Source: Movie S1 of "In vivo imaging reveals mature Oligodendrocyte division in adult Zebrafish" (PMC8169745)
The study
The authors use optic nerve injury, optic nerve transplantation and live imaging in adult zebrafish to ask what oligodendrocytes (the myelin-forming cells) do during remyelination.

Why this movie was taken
A segment of optic nerve from an adult olig2:eGFP fish was grafted into the cut optic nerve of an adult AB/wild-type host, so that only donor-derived olig2+ cells are green, and sparsely scattered. The film was taken in the living, anaesthetised host 3 months after transplantation. The left optic nerve is viewed from the right orbit; the eyeball is towards the bottom and the chiasm towards the top. Single panel, green channel only: eGFP marks two olig2+ cells and their processes, which the authors regard as complex oligodendrocytes. Each image is made from 25 confocal optical slices 1 µm apart, taken about every 1 min; the printed clock runs from 00:00:00 to 00:15:28. Scale bar 10 µm.

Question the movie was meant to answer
What do the donor-derived olig2+ cells and their processes do in the host nerve over about 15 min?

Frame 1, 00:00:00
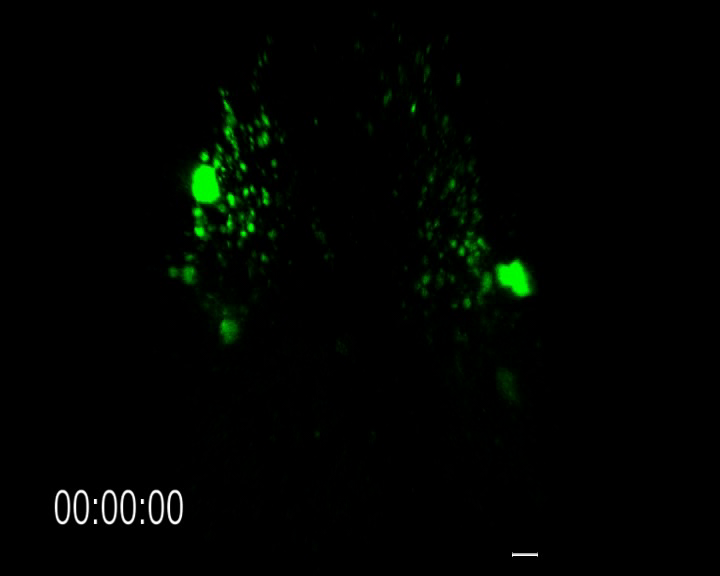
In an adult fish optic nerve, retinal ganglion cell axons run from the eye to the chiasm and are wrapped by oligodendrocytes, each of which can send processes to many axons. After injury, zebrafish regrow these axons and remyelinate them. Because only the graft carried olig2:eGFP, each labelled cell here comes from the donor, and its arbor can be followed without labelled neighbours. The film asks whether such a cell, three months after grafting, holds its processes still or keeps remodelling them over minutes.

Two donor cells have persisted, one near each side of the nerve, roughly 120 µm apart. Their somata are filled with eGFP, one a compact oval about 10 by 15 µm and the other two-lobed. Each cell directs its arbor mostly inward, into the nerve, as dozens of small spots and short streaks, many elongated along the eye-chiasm axis, as expected if they follow axons. The spots look detached but are probably cytoplasm-rich parts of thin processes or sheaths, since compact myelin holds little cytosolic eGFP and the connecting stalks may be too dim to see. This complexity fits the authors' reading of mature oligodendrocytes, but olig2 also marks precursors, and myelin itself is unlabelled. A single frame cannot yet show movement.

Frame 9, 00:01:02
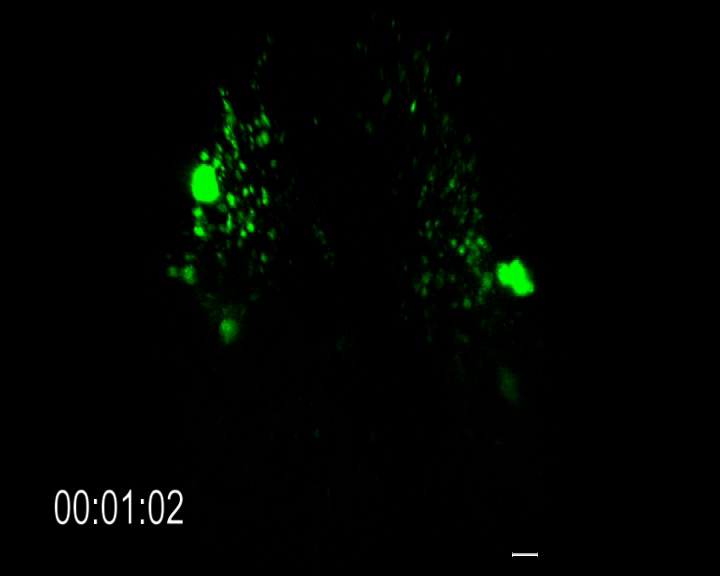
Nothing can yet be said about how these donor cells behave over time. Although the clock has advanced by a minute, the frame still shows the first image stack, so the unchanged spots and streaks beside each soma are the same sample seen twice and not evidence that processes are anchored. The slightly sharper outline of the two-lobed soma is likewise not a movement of the cell. Stability or remodelling can be judged only once the next stack appears, and with stacks about a minute apart, any extension or retraction completed between them will look like a sudden step.

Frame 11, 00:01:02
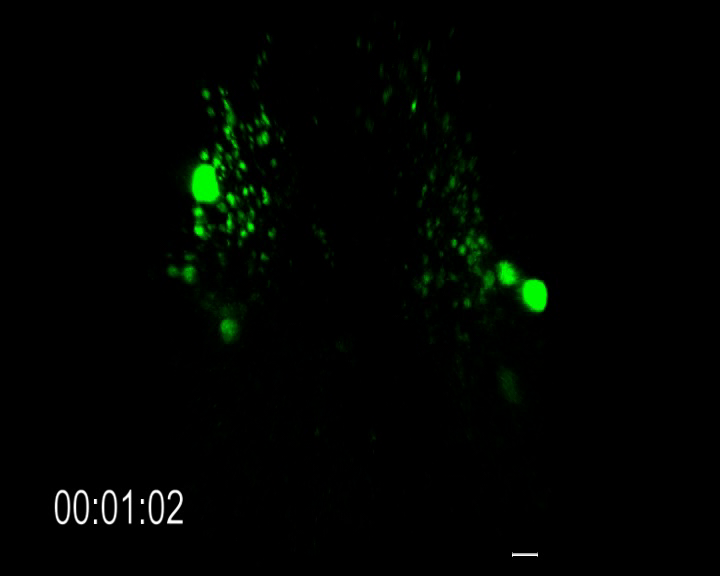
The donor cell whose soma looked two-lobed now separates into two bodies. A large, saturated body about 9 by 12 µm has shifted roughly 8 µm outward and eyeward, until it touches the edge of the imaged area. A smaller, dimmer body stays beside the arbor, where the inner lobe was, with a faint bridge between them. Neighbouring spots and the other soma hold position, so whole-nerve drift does not explain this. The two lobes were probably two overlapping bodies: a soma and a swollen process base, or two cells.

This is the first new stack, so the shift took about a minute. Roughly 8 µm per minute is fast for a glial soma, so the body may have been pulled or released from tension, or it may be a separate, very motile olig2+ cell leaving a fixed one. Division is possible, but the bodies are unequal, and without a nuclear marker no mitosis is visible.

Beside the other cell, two eGFP-filled spots appear in a line, about 28 and 35 µm chiasm-ward of its soma. Extension, a moving fragment caught twice during one stack, or a change in imaged depth could explain them.

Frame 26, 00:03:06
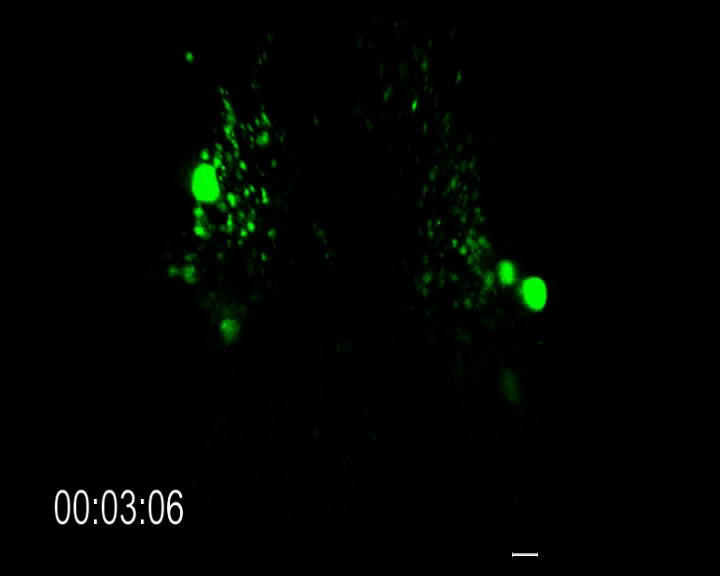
A small eGFP-filled structure near the first donor cell, whose compact soma lies opposite the split pair, is highly mobile, while nearly everything around it stays in place. The two spots that had appeared chiasm-ward of that soma are gone, and one of similar size to the outer one now sits about 16 µm further out, nearly 50 µm from the soma, roughly on the line the two had marked. Only one stack, taken at 00:02:04, shows it there, so whether it has stopped is unknown. A focus change alone does not explain it well. If it is the same structure, it may be a swollen process tip whose stalk is too dim to see. But about 16 µm within a minute is fast for actin-driven outgrowth, so a shed fragment, perhaps carried by an unlabelled phagocyte, is also possible.

The split pair opposite has stopped separating over this one interval. The large body shifts less than 1 µm back chiasm-ward, and the smaller one looks narrower, with a fainter bridge. A jump followed by a pause fits a brief pull or release, but stop-and-go migration of a separate cell would look similar.

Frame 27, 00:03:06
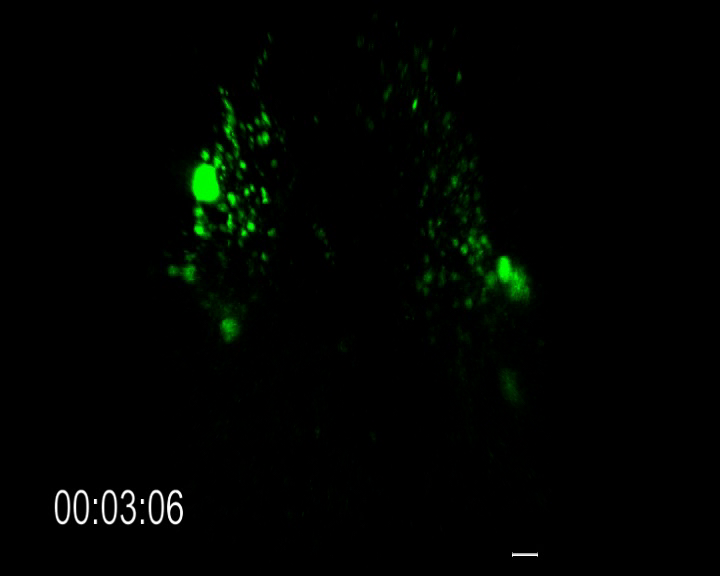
The large saturated body of the split pair abruptly vanishes from the outer side of the second donor cell. About 8 µm inward and chiasm-ward of where it was, close to where the outer lobe lay at the start, lies a dim, ragged eGFP patch touching the smaller body, which has brightened, narrowed and shifted about 2 µm. Neighbouring arbor spots and the opposite soma keep their place and brightness, so bleaching or drift of the whole nerve cannot explain this.

Because the large body had reached the edge of the imaged area, it may have moved out sideways. It may instead have swung back and sunk largely below the imaged depth, in which case the patch is part of it. Membrane rupture with eGFP leakage would also dim it; a compact body returning would argue against that. The smaller body has held its place beside the arbor through all of this, so it is the better candidate for the soma of the cell that owns these processes. The further move after a minute's pause makes a single release of tension less likely.

Opposite, the mobile spot far chiasm-ward of the first soma has vanished while that cell's arbor stays put. Withdrawal of a process tip, a departing fragment or loss from the imaged depth all remain possible.

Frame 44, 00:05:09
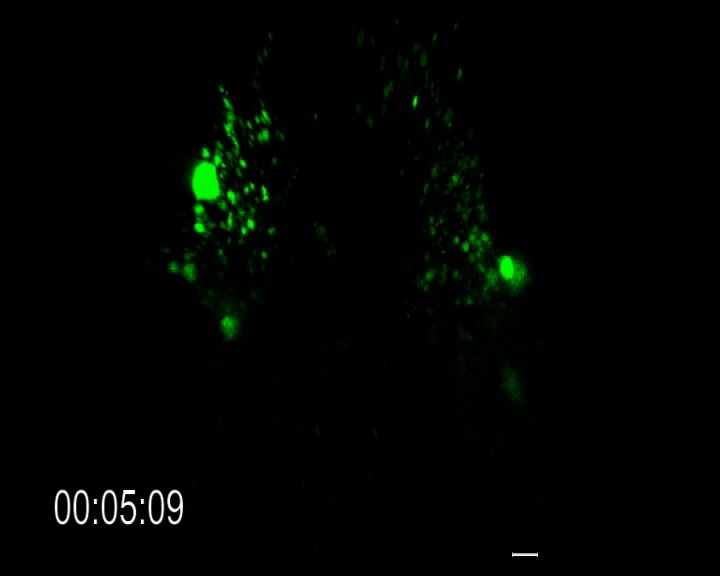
The second donor cell is still changing shape at its soma end, while both arbors stay in place. Over two successive steps its dim eGFP patch has drawn in about 4 µm chiasm-ward and now forms a rounder, smoother halo against the bright body, which has become a fuller oval about 5 by 8 µm. The movement is spread over both steps, larger in the first, which suggests a slow shift rather than an abrupt jump. Nearby spots shift by only about 1 µm or less, as does the opposite soma, which is slight drift of the whole nerve.

The patch has kept its form for about two minutes while moving, which weakens my suggestion of rupture, because freely leaked eGFP should disperse within seconds. A cell body lying mostly outside the imaged depth and moving slowly alongside the fixed one is more likely. The large saturated body has not returned, and the bright oval could itself be the soma.

The first cell's distant spot remains absent.

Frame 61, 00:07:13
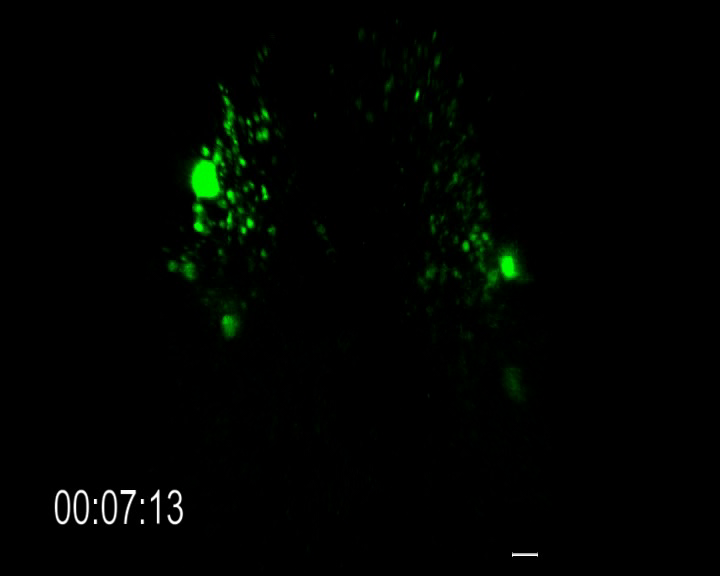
The dim eGFP patch at the second donor cell's soma end has moved around the fixed bright body, from its outer, eyeward side to its chiasm-ward side. Over two steps the eyeward part more than halves while the chiasm-ward part nearly triples, and the bright body keeps its size and place. Since the patch first appeared about four minutes ago it has travelled roughly 14 µm, about 3 µm per minute, and its diffuse outline suggests that it lies mostly beyond the imaged depth. This fits a separate, slowly moving olig2+ cell passing a stationary one better than a soma settling back into place, although one cell rotating or flattening could look similar.

With the same steps, several streaks chiasm-ward in that cell's arbor shift about 2-3 µm chiasm-ward, while spots beside its soma barely move. Processes anchored to axons would be carried along if the tissue shifted on this side of the nerve, but active remodelling remains possible.

The first cell's soma and arbor shift less than 1 µm, and its distant spot has not returned. A faint new spot appears between the two arbors, toward the chiasm.

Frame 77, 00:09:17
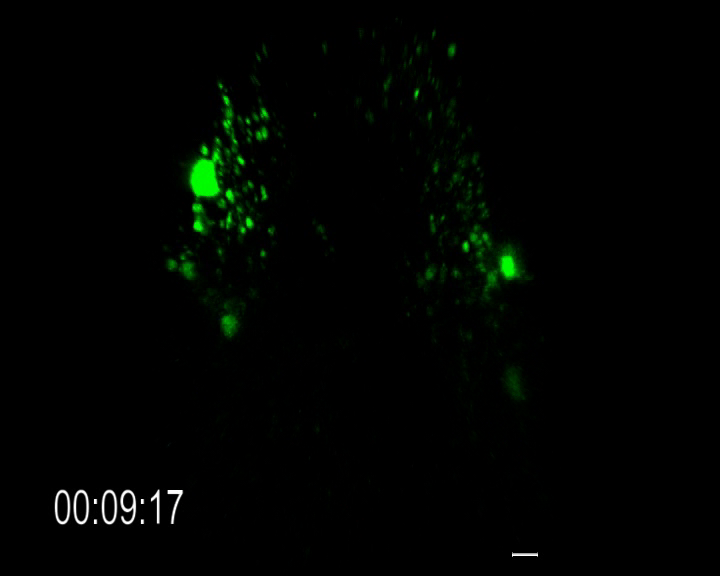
A small eGFP-filled structure travels steadily toward the chiasm between the two arbors. The faint spot seen there at 00:07:13 advances about 4 µm and then nearly 5 µm in successive steps, while neighbouring streaks move less than 0.5 µm, so tissue drift does not carry it. A motile process tip with an invisible stalk, or a fragment carried by an unlabelled cell, could move this way; an oblique process entering the imaged depth at successive levels is another possibility.

The second donor cell has settled meanwhile: its bright body and the diffuse eGFP on its chiasm-ward side keep their size and place over two steps, so whatever was moving past it has paused.

At the far chiasm-ward edge of that cell's arbor, a compact spot roughly 3 by 4 µm appears about 85 µm from the bright body during the 00:08:15 period and then stays put. A smaller spot about 12 µm eyeward of it faded as it appeared, so one structure may have moved, or one left the imaged depth while another entered. No stalk is visible, so I cannot assign it firmly to this cell.

Most of the first cell's arbor stays in place.

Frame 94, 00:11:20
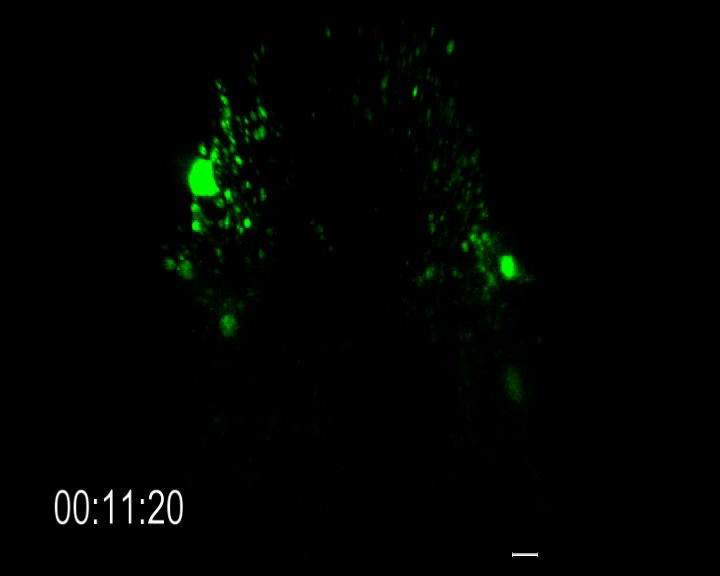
The small eGFP spot travelling between the two arbors makes one more advance of about 5 µm chiasm-ward and then nearly stops, shifting about 2 µm, mostly sideways. Its even pace of 4-5 µm per minute over three intervals, about 14 µm in all, well above the movement of its surroundings, makes one moving structure more likely than two unrelated ones. That it slows without disappearing fits a motile tip or a carried fragment, though its identity cannot be told without a stalk or a phagocyte label.

Both donor cells keep their somata and most of their arbors in place, with processes shifting about 1 µm or less. In the last step the diffuse eGFP on the chiasm-ward side of the second cell's bright body fades by half, and a faint haze strengthens inward, over the base of the arbor. The same dim cell body may be moving on or sinking. A thin wedge is left on the bright body's outer, eyeward side, which could be a thin cell edge at a new depth, so I would not call it a new process.

The spot at the far edge of that arbor persists, moving with its neighbours. Several small spots inward and eyeward of the first soma have begun to dim, while those chiasm-ward of it have not, as expected if the nerve tilts slightly in depth.

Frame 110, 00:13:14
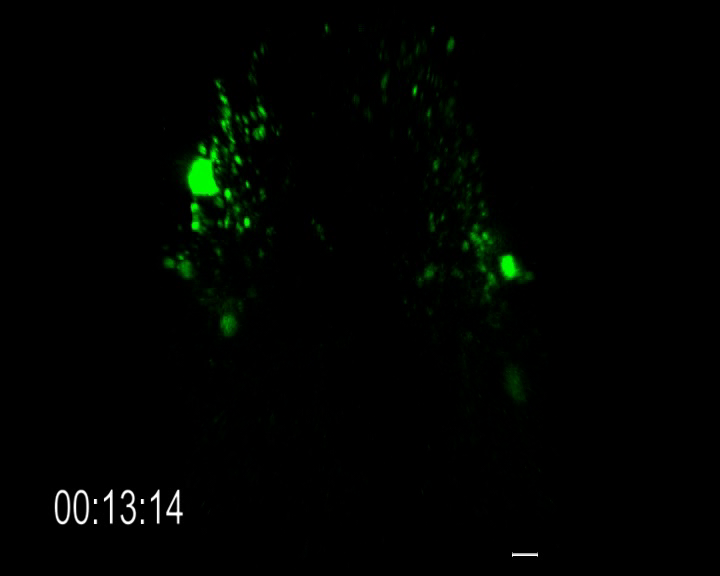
The second donor cell keeps its bright body in place, but the thin eGFP wedge on its outer, eyeward side becomes a rounded knob about 3 µm across, joined to the body by a faint bridge. It forms in the single step available here. The knob reaches no further out than the wedge tip did, so this is not outgrowth. Cytoplasm may have gathered in an existing thin extension, or more of a deeper structure may have entered the imaged depth. Because this side is also where the large saturated body once lay, part of that body returning is possible, though the knob is far smaller and dimmer. Its reappearance as a discrete shape makes a real cell part more likely than I allowed for the wedge.

In the same step, the first cell's arbor dims by roughly a tenth beside its unchanged soma, continuing the earlier decline, and far chiasm-ward streaks on the opposite side shift only about 0.5 µm. Slight tissue movement, partly in depth, fits this better than coordinated withdrawal. The spot that had travelled between the arbors moves about 2 µm further chiasm-ward, more than its surroundings but slower than before.

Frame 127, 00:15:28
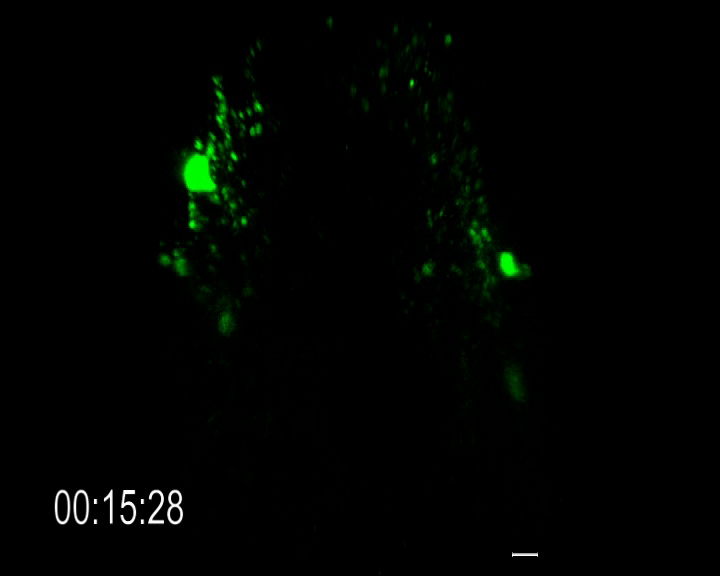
Both donor arbors are now carried by the nerve more than they visibly remodel. In small steps, the most chiasm-ward processes move about 2-3 µm chiasm-ward and the first cell's soma about 2 µm, chiasm-ward and outward, while the dim bodies nearest the eye barely move chiasm-ward. This graded shift suggests that the tissue stretches or tilts slightly, taking axon-anchored processes along; independent crawling would not be so coordinated.

The arbor beside and eyeward of the first soma keeps losing signal and ends at about 40% of its starting level, with the largest drop in the last step, and a faint row between the cells fades almost completely over the same steps. That cell's soma and its chiasm-ward processes keep their brightness, so bleaching cannot explain it. A tilt that carries the inward, eyeward part out of the imaged depth fits best, but real withdrawal of some processes cannot be excluded.

In the last step, the second cell's outer knob comes about 1 µm closer to the bright body and joins it more broadly. Its persistence supports a real cell part, perhaps being drawn in, though tilting could look the same.

The large saturated body has not returned, so its identity stays open. Over 15 minutes many processes can be followed in place, while a few spots and bodies move fast; active remodelling of the arbors themselves remains possible but unproven.

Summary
Oligodendrocytes send out many processes to wrap axons. Here only donor-derived olig2+ cells carry eGFP. Three months after grafting, two labelled cells persist about 120 µm apart, with arbors of spots and streaks lined up along the eye-chiasm axis, as expected if they follow host axons.

Much of this pattern can be matched over minutes, alongside a few fast movements. Spots near the first cell appear by 00:01:02, one lies nearly 50 µm from its soma at 00:02:04, and it is gone by 00:03:06. In the second cell, the two-lobed soma becomes two bodies by 00:01:02. The smaller one then stays in place throughout. The larger, saturated one moves about 8 µm outward to the edge of the imaged area and disappears by 00:03:06. A dim patch takes its place, moves around the fixed body to its chiasm-ward side by 00:07:13 and fades after 00:10:18. A small outer knob forms at the 00:12:22 stack. From 00:07:13 to 00:10:18 another small spot travels about 14 µm chiasm-ward between the arbors.

Slow tissue movement adds up meanwhile. By 00:15:28 a bright chiasm-ward streak has moved about 9 µm chiasm-ward and the first soma about 4 µm, but the dim bodies nearest the eye only about 2 µm or less. The nerve probably stretches or tilts, carrying its cells along.

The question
Partly answered. The donor-derived cells keep complex, axis-aligned arbors while a few labelled parts move within minutes. The frames at 00:00:00 and 00:11:20 show that much of each arbor persists. Those at 00:03:06 and 00:07:13 show a distant spot being lost and the second cell's soma end rearranging. Active extension or retraction is not clearly shown: the stalks are too dim, the tissue moves, and a 25 µm depth range can lose structures. The arbor beside the first soma dims to about 40% by 00:15:28 while its chiasm-ward part does not, which fits tilting out of depth better than bleaching but leaves withdrawal possible. Neither axon contact nor myelin formation can be judged, because neither is labelled.

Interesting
First, the large saturated body beside the second cell moves about 8 µm within a minute, then disappears. It could be a soma being pulled, a separate motile donor cell leaving a fixed one, or a daughter cell after a division that ended before filming. In the study's second movie an olig2+ cell also gives off a second large body within minutes, and in the third the authors track a quickly migrating body as a daughter cell. I am fairly sure of the displacement but not of its identity. A nuclear marker with a membrane marker, imaged faster, wider and deeper, would separate these.

Second, small eGFP spots move far faster than their surroundings: one near the first cell by about 16 µm in one step, another between the arbors at a steady 4-5 µm per minute. They could be process tips or shed fragments carried by a phagocyte. I am fairly confident that the second is one moving structure, less so for the first. Labelling microglia together with a membrane-targeted reporter in olig2+ cells would test this.

Third, displacement increases toward the chiasm, which suggests stretch or tilt of the nerve, perhaps from relaxing muscle or changing blood flow. I am fairly confident of the gradient but not of its cause. Labelled axons and vessels, imaged with heartbeat recording, would show whether processes move with the axons or slide along them.

